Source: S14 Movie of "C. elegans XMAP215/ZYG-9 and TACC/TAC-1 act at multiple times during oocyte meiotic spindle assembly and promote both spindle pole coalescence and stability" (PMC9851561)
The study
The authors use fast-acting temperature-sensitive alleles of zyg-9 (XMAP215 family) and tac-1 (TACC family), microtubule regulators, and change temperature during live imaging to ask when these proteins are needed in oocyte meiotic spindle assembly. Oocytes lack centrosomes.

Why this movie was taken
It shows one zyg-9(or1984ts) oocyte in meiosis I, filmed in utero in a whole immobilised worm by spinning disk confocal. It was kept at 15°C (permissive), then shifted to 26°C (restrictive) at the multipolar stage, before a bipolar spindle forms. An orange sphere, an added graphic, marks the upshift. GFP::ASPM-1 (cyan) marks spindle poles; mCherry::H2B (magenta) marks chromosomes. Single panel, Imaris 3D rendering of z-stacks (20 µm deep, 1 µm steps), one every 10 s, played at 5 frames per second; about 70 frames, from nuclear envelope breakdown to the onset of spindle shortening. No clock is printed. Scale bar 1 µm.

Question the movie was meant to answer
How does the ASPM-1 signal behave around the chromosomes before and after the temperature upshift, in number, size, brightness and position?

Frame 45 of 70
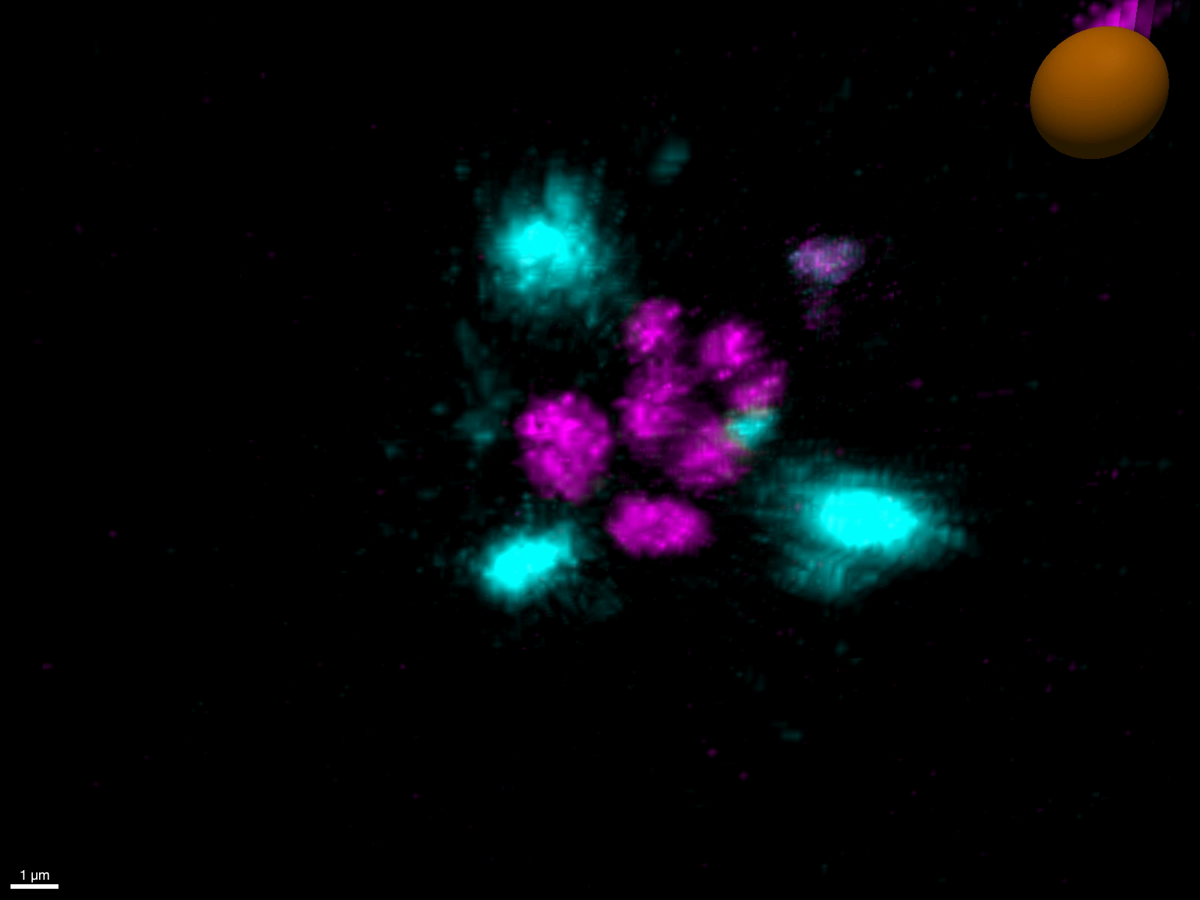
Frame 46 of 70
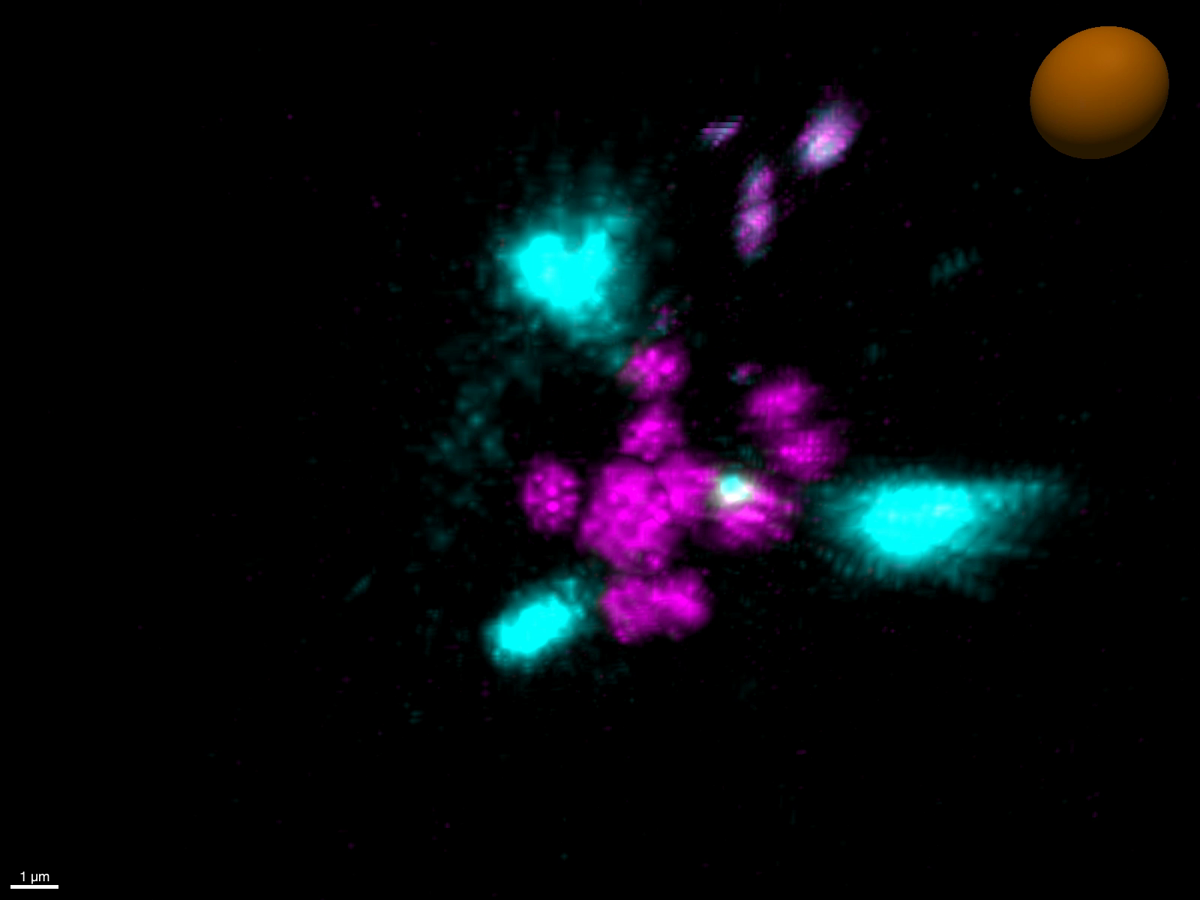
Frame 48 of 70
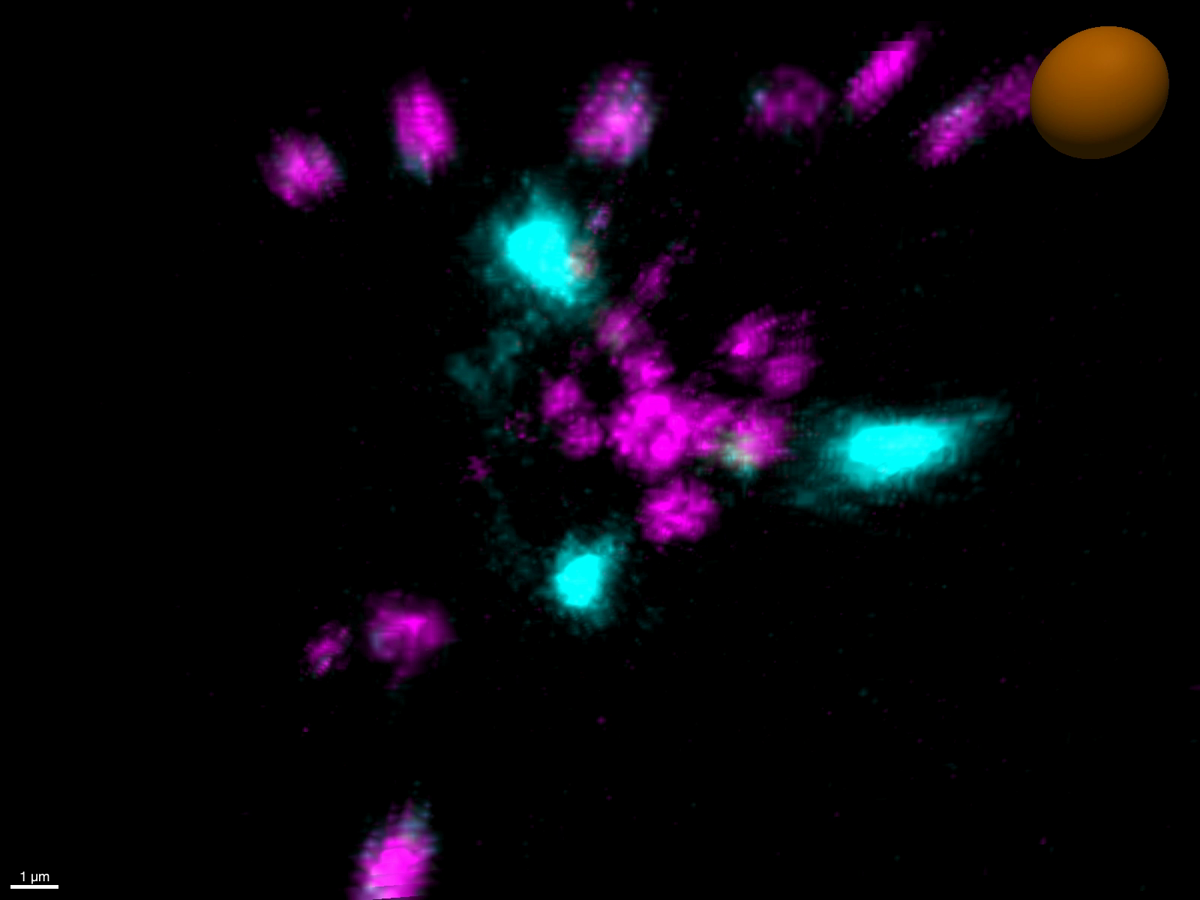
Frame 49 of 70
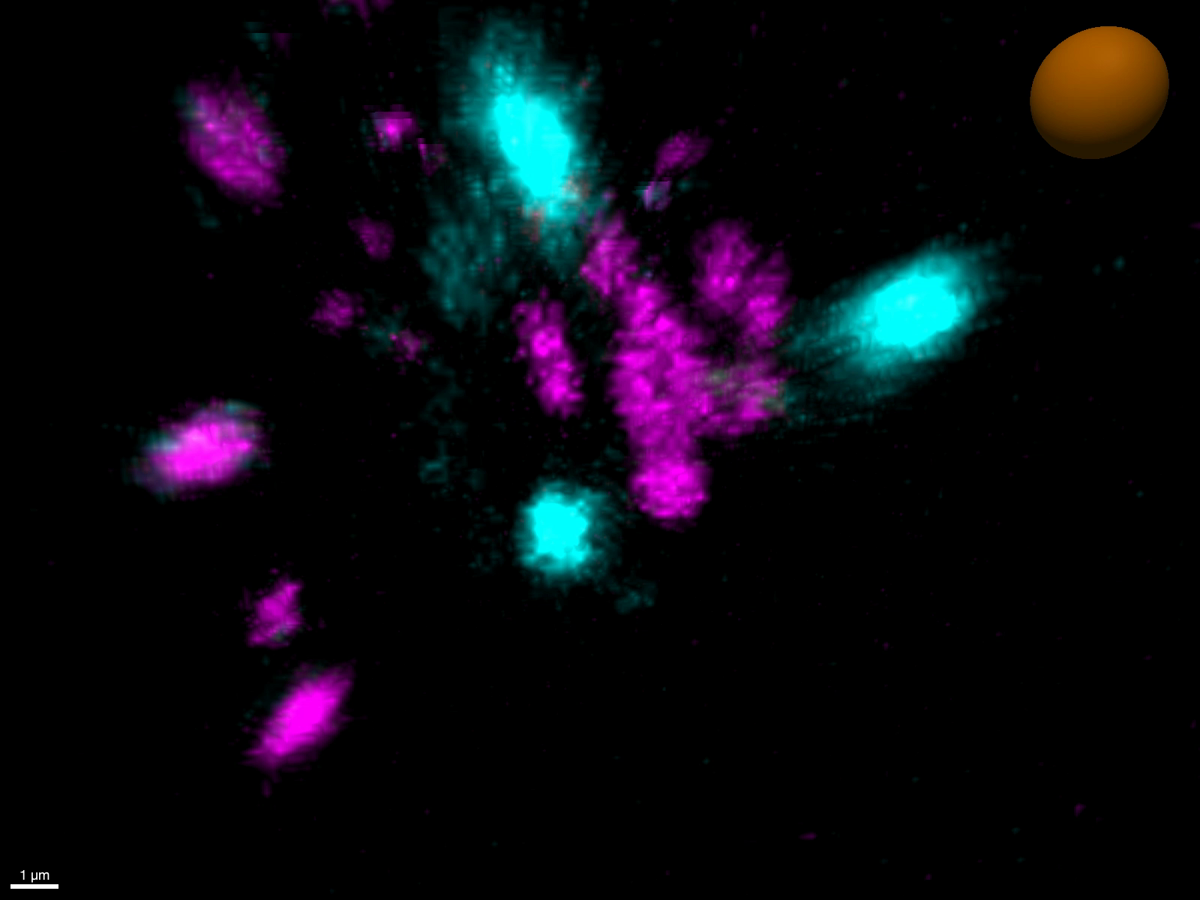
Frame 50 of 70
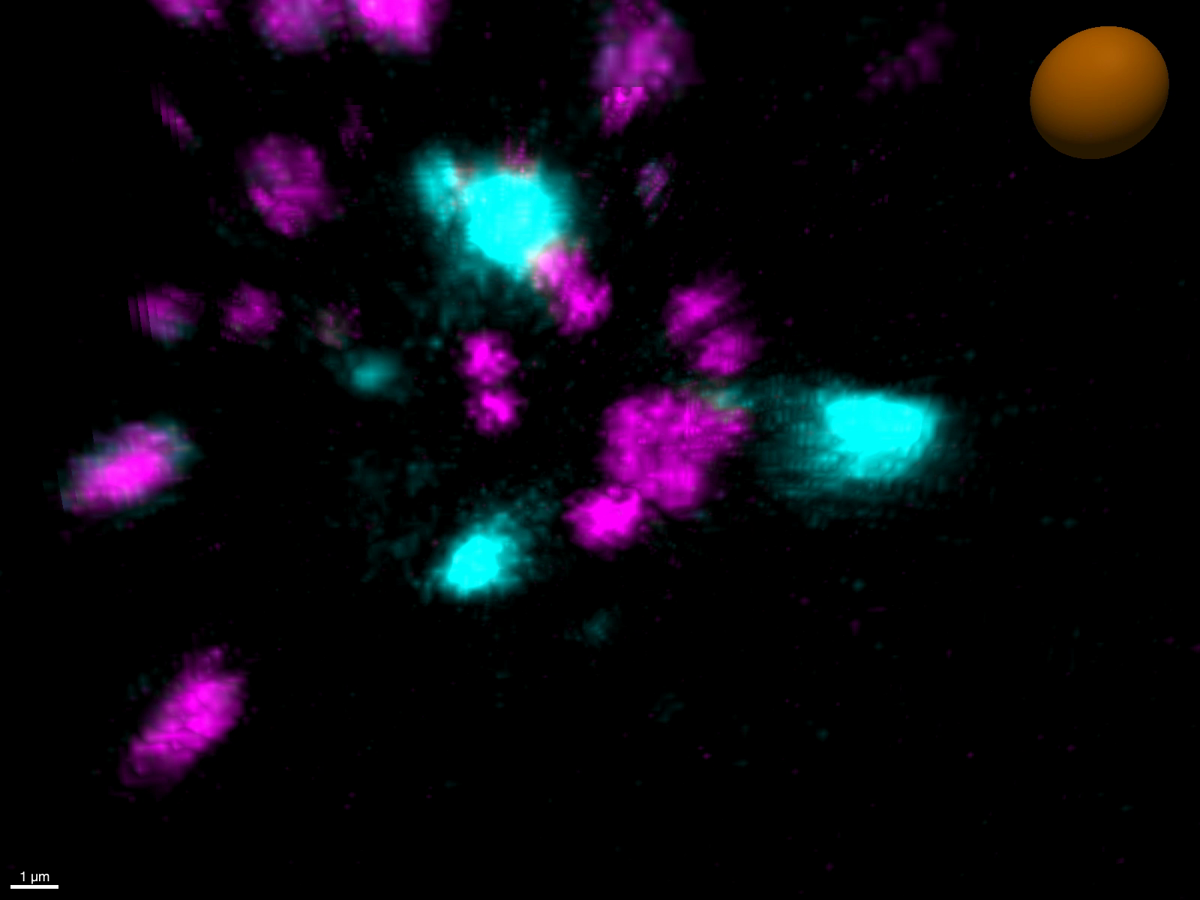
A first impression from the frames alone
Poles stay compact but never merge: a stable tripolar endpoint after late ZYG-9 upshift. Seen: ASPM-1 goes from four domains (frame 42) to three compact poles by frame 45, and all three persist to frame 70, about four minutes, through repeated changes in spacing. Merging appears to stop at three while focusing within each pole continues. Known: ZYG-9 knockdown leaves oocyte pole foci unable to coalesce stably. Inference: after the multipolar stage, focusing within a pole and coalescence between poles may be separable, with ZYG-9 needed mainly for coalescence. A single oocyte cannot exclude a slow but normal intermediate, and when the protein loses activity is not shown.

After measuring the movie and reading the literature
Three spindle poles persist, as already reported
When ZYG-9 is switched off while a worm egg cell is building its spindle, this one cell keeps three large spindle poles instead of two up to the end of the movie; the source paper already pictures this cell and counts the outcome, and one pole fragment still appears to join another pole after the switch.

What cannot be tested comes first: the clip ends at about spindle shortening, the display is saturated, and depth is lost. 'Never merge' and 'endpoint' are therefore untested.

Worm oocytes lack centrosomes and gather many small foci into two spindle poles. The first reader saw three compact poles persist after ZYG-9 inactivation and proposed that focusing continues while merging stops.

The three poles are real in this one oocyte: separate at a high threshold in 29 of 29 frames, 42 to 70, through many views. In the control upshift the lower threshold finds two in 7 of 7 late sampled frames and the higher one in 6 of 7, although the higher one scatters from one to four in earlier frames.

Several measurements cut against the wording. A fourth focus lasts to about frame 48. The largest pole grows, by an unreliable factor. The two larger poles converge and their outlines touch in frame 70. After the upshift one focus splits, and a daughter closes stepwise on the bottom pole and forms one peak with it by frame 43. That body stays connected in 27 of 27 later frames. Against true fusion, two peaks recur in 4 of the 27 and most of the core is saturated.

The outcome is in the source paper. Fig 4H is this oocyte, with the split arrowed and three poles in the last panel. Fig 2I counts 9 of 18 zyg-9(or1984ts) upshifts tripolar, 3 of 18 with more poles, 6 of 18 bipolar, and 8 of 8 controls bipolar. Table 2 records splits in 6 of 9 mutant oocytes and 0 of 6 controls. The authors conclude that ZYG-9 promotes fusion partly by opposing fission. Three further upshifted oocytes with three foci look two-bodied later (3 of 3), which argues against a stable endpoint. The proposed rescue was done: in S17 foci disperse and two poles form at 15°C. Repetition is partial: 2 of 3 mutant movies opened show a three-armed stage; tac-1 movie S15 ends with one or two bodies.

Earlier RNAi work reported unstable and tripolar spindles, and acute depletion showed that pole structure as such does not need ZYG-9.

Best explanation: the published tripolar phenotype (about 90%). That splitting causes it here is inference (about 60%). What is left as new is one apparent fusion event in one oocyte (about 30%), with its cause, and the time ZYG-9 activity was lost, untested.

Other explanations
1. Reader's reading: focusing continues while between-pole coalescence specifically stops at three. For: three cores, 29 of 29 frames. Against: one apparent inter-pole fusion about 110 s after upshift, loss of a fourth focus after frame 46, and failure to fuse is not told apart from fusion balanced by splitting. Likelihood 0.15.
2. Slow but normal intermediate. For: late convergence; in Fig S7B 3 of 3 zyg-9 upshifts with three foci look two-bodied at 830-960 s; this movie runs 380 s after upshift, near the short end of 370-660 s for zyg-9. Against: 8 of 8 controls are bipolar at shortening. Likelihood 0.1 as normal delay; later resolution of three into two during shortening remains open.
3. Temperature jump alone. Against: 8 of 8 controls, S13. 0.03.
4. Third body is a projection or saturation artefact. Against: many views, and the separate projection in Fig 4H. 0.02.
5. Apparent fusion is only overlap. For: 2D render, saturated core, two peaks in 4 of 27 later frames. Against: stepwise approach and one component in 27 of 27 frames. 0.25.

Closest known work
NEAREST: PMC9851561 (source, opened): same oocyte and outcome, with counts. Left as new: only that one split daughter joins a different pole, 1 event in 1 oocyte.
PMC7328010 (opened, passages): ZYG-9 RNAi gives unstable foci during coalescence and some tripolar spindles with three chromosome masses; not timed. It contrasts this with KLP-15/16 loss, where foci fail to coalesce.
PMC9757581 (opened, passages): acute ZYG-9 removal splits formed poles; long-term depletion 44 of 45 multipolar or collapsed; monopolar spindles unaffected, so ZYG-9 is not needed for pole structure per se. Different stage and method; anticipates much of the separability idea.
PMC8963883 (dynein and pole integrity): search result only, not opened.

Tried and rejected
Low-threshold blob counts (include nuclei outside the oocyte; replaced by a red/green filter). Largest-pole area as a growth rate (saturation, view changes). S17 as simple merging of three poles (foci disperse, then two form). Frame 70 as a merger (two cores remain at 170). Proof of fusion from peak counts: core saturated, and two peaks recur in 4 of 27 frames.

